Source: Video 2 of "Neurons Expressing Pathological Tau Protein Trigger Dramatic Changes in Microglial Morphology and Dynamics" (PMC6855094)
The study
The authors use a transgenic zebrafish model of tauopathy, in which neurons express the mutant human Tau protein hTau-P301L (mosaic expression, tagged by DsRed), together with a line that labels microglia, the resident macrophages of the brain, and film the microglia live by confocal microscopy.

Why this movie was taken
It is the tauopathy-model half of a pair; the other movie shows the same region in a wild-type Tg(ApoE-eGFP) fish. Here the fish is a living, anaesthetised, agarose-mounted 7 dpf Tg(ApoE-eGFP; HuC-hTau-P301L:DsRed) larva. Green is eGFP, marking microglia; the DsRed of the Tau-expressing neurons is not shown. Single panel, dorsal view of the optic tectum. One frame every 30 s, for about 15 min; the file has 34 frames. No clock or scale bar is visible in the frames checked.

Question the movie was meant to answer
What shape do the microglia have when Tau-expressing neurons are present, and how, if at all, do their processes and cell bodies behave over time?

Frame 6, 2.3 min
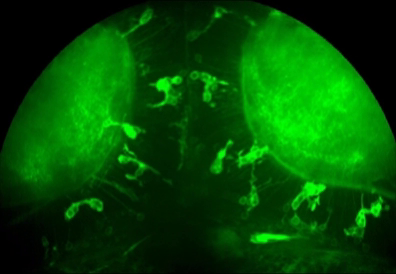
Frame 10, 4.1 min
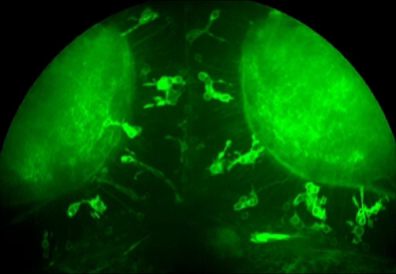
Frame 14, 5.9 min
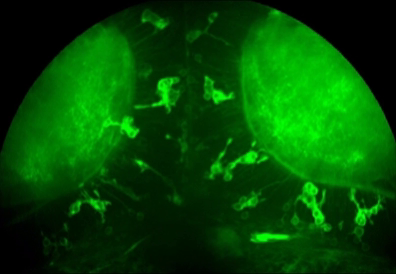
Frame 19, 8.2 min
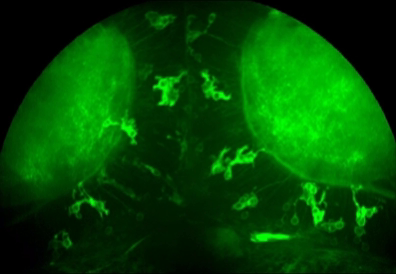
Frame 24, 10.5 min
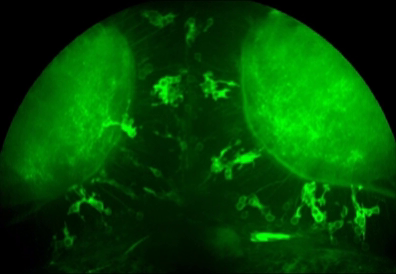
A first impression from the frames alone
A microglia leaves a ring parked on a thin thread, then sends cytoplasm back to it many minutes later. Seen: the arm draws back at about 1.4 min and a faint dark-centred ring remains where its tip had been. The ring stays in place, becomes teardrop-shaped and hangs from a thin curved thread from about 3.2 to 9.5 min, while the cell moves most of its cytoplasm into other arms. Bright cytoplasm appears beside it at 10.0 min and a thick arm joins it from 10.5 to 11.4 min, then thins again. Known from other work: phagosomes formed at branch tips in wild-type tectum are usually carried to the body, and some cups are aborted. Inference: the thread may act as a retained line that lets the cell return to an unfinished target. The ring could instead be a glial soma or a fixed object that the arm merely touches twice.

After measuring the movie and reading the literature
The parked ring is a stationary neighbouring cell
In one event, what looked like an object left by an immune cell on a thread is most likely a stationary, faintly labelled neighbouring cell with its own fibre, which the immune cell meets, leaves and meets again largely by another route.

Untested first: there is no depth, glial marker, death marker or DsRed in this movie, so who owns the ring and whether cells truly touch are inferred. The evidence is one event.

Microglia in the fish tectum reach out arms, take dying neurons at the tips and usually haul them in. An arm that left its catch on a line and later came back along it would be unusual. The frames do show the sequence described: an arm draws back, a small ring with a pointed neck stays, a thin thread rises from it, and about eight minutes later a thick arm arrives at the neck.

The ring and thread do not behave like the microglia's property. Keeping only the darkest value of each pixel over all 34 frames removes what moves. Ring and thread both survive, with thread contrast 11.5 against -2.5 to +1.7 on five shifted paths, and the thread heads towards the neuropil. The ring shifts by less than one pixel over frames 4 to 22 and is already present under the arm. When the arm returns, its upper part runs several pixels to the right of the thread, which remains visible in 3 of 3 frames. That meets the first reader's own refuting condition for the upper part only: close to the ring, arm and thread merge and cannot be told apart.

Two other movies contain similar stationary teardrop bodies with their own fibres, two in wild-type Video 1 and two in tau Video 3. An automatic test recovered the fibre direction at two or more radii in three of the four. In one, a microglia arm moves onto the body and covers it while the fibre stays put. The shape fits radial glia, an inference. Published in situ work reports ring-like apoeb signal in tectal cells that are not microglia, so label outside microglia is expected.

Engulfment is not supported: ring brightness is unchanged when the second arm joins. Two measurements lean the other way or stay open. A faint one-sided crescent vanishes between frames 14 and 15. And places visited early were covered again late more often than unvisited ones, 39% against 25%, though nearness to the cell alone could explain this.

The source paper's text parts, Figures 1 and 3 and both supplementary figures neither mark nor discuss such rings. I read this as a real sequence wrongly explained, at about 85%. The leftover lead, microglia meeting living glia-like somata, rests on two rings in two tau movies against none of two in wild type by eye, and resembles reversible soma contacts in prion mice. A radial-glia reporter and a 3D stack would settle it.

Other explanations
1. Target or phagosome parked on a retained microglial line (first reader), about 10%. FOR: thread continuous with the arm tip in frames 4-20; new arm ends at the ring neck and cannot be separated from the thread there. AGAINST: upper thread persists beside the arm in 3 of 3 frames, ring is fixed, look-alikes exist without microglia.
2. Aborted then resumed attempt on a dying neuron, about 5%, overlapping with 1. FOR: about 40% of attempts abort in tectum (PMC9674339). AGAINST: no shrinkage, displacement or added ring signal; no death marker.
3. Labelled neuron or another cell rather than radial glia, about 10%; not separable with GFP alone.
4. Overlap in projection without touch: about 30%, compatible with the best explanation; not testable without depth.
5. Return guided to an earlier place. Pixels visited early and then left were covered again late in 119/303 (39%), against 147/580 (25%) for pixels not visited earlier. This leans towards return rather than uniform chance, but simple nearness to the cell gives the same bias, pixels are not independent, and there is one event, so it decides nothing.
6. Display, drift or repeated-frame artefact: rejected.

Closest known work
Nearest: PMC8822359 (opened by passages): ring-like apoeb signal in mpeg1-negative tectal cells. Same: apoe-related label outside microglia. Differs: fixed tissue, transcript, no contacts.
PMC9674339 (opened by passages): tectal microglia form cups, about 40% aborted. No retained tether or guided return in the passages read.
PMC12782555 (opened by passages): reactive microglia in prion mouse slices envelop neuron somas and release them without phagocytosis. Same: reversible soma contact by mobile microglia in disease. Differs: mouse, neurons, hours.
PMC10820749 (opened by passages): Mueller glia-microglia contacts during clearance in fish retina. Differs: retina, shared dying-cell cargo.
Left as new: nothing established; only a lead that microglia meet glia-like somata (2 rings in 2 tau movies).

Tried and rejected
Template tracking loses the ring in frames 1-3 and 24-29, when the bright arm is present; those positions were not used. Fixed-path contrast fails for the lower thread after frame 22, so row peaks were used. An automatic contact count around seven hand-chosen rings was rejected: it flags frames in Videos 1 and 3 where sampled crops show no microglia on the ring, and misses frames 25, 26 and 28 of the main event; contact counts here are by eye. Of the two faint neighbours R2 and R3 in the main movie, R3 is barely above background (+6), so neither is counted as a look-alike. The frame 14-15 brightness step was considered as microglial release; its source is undecided.

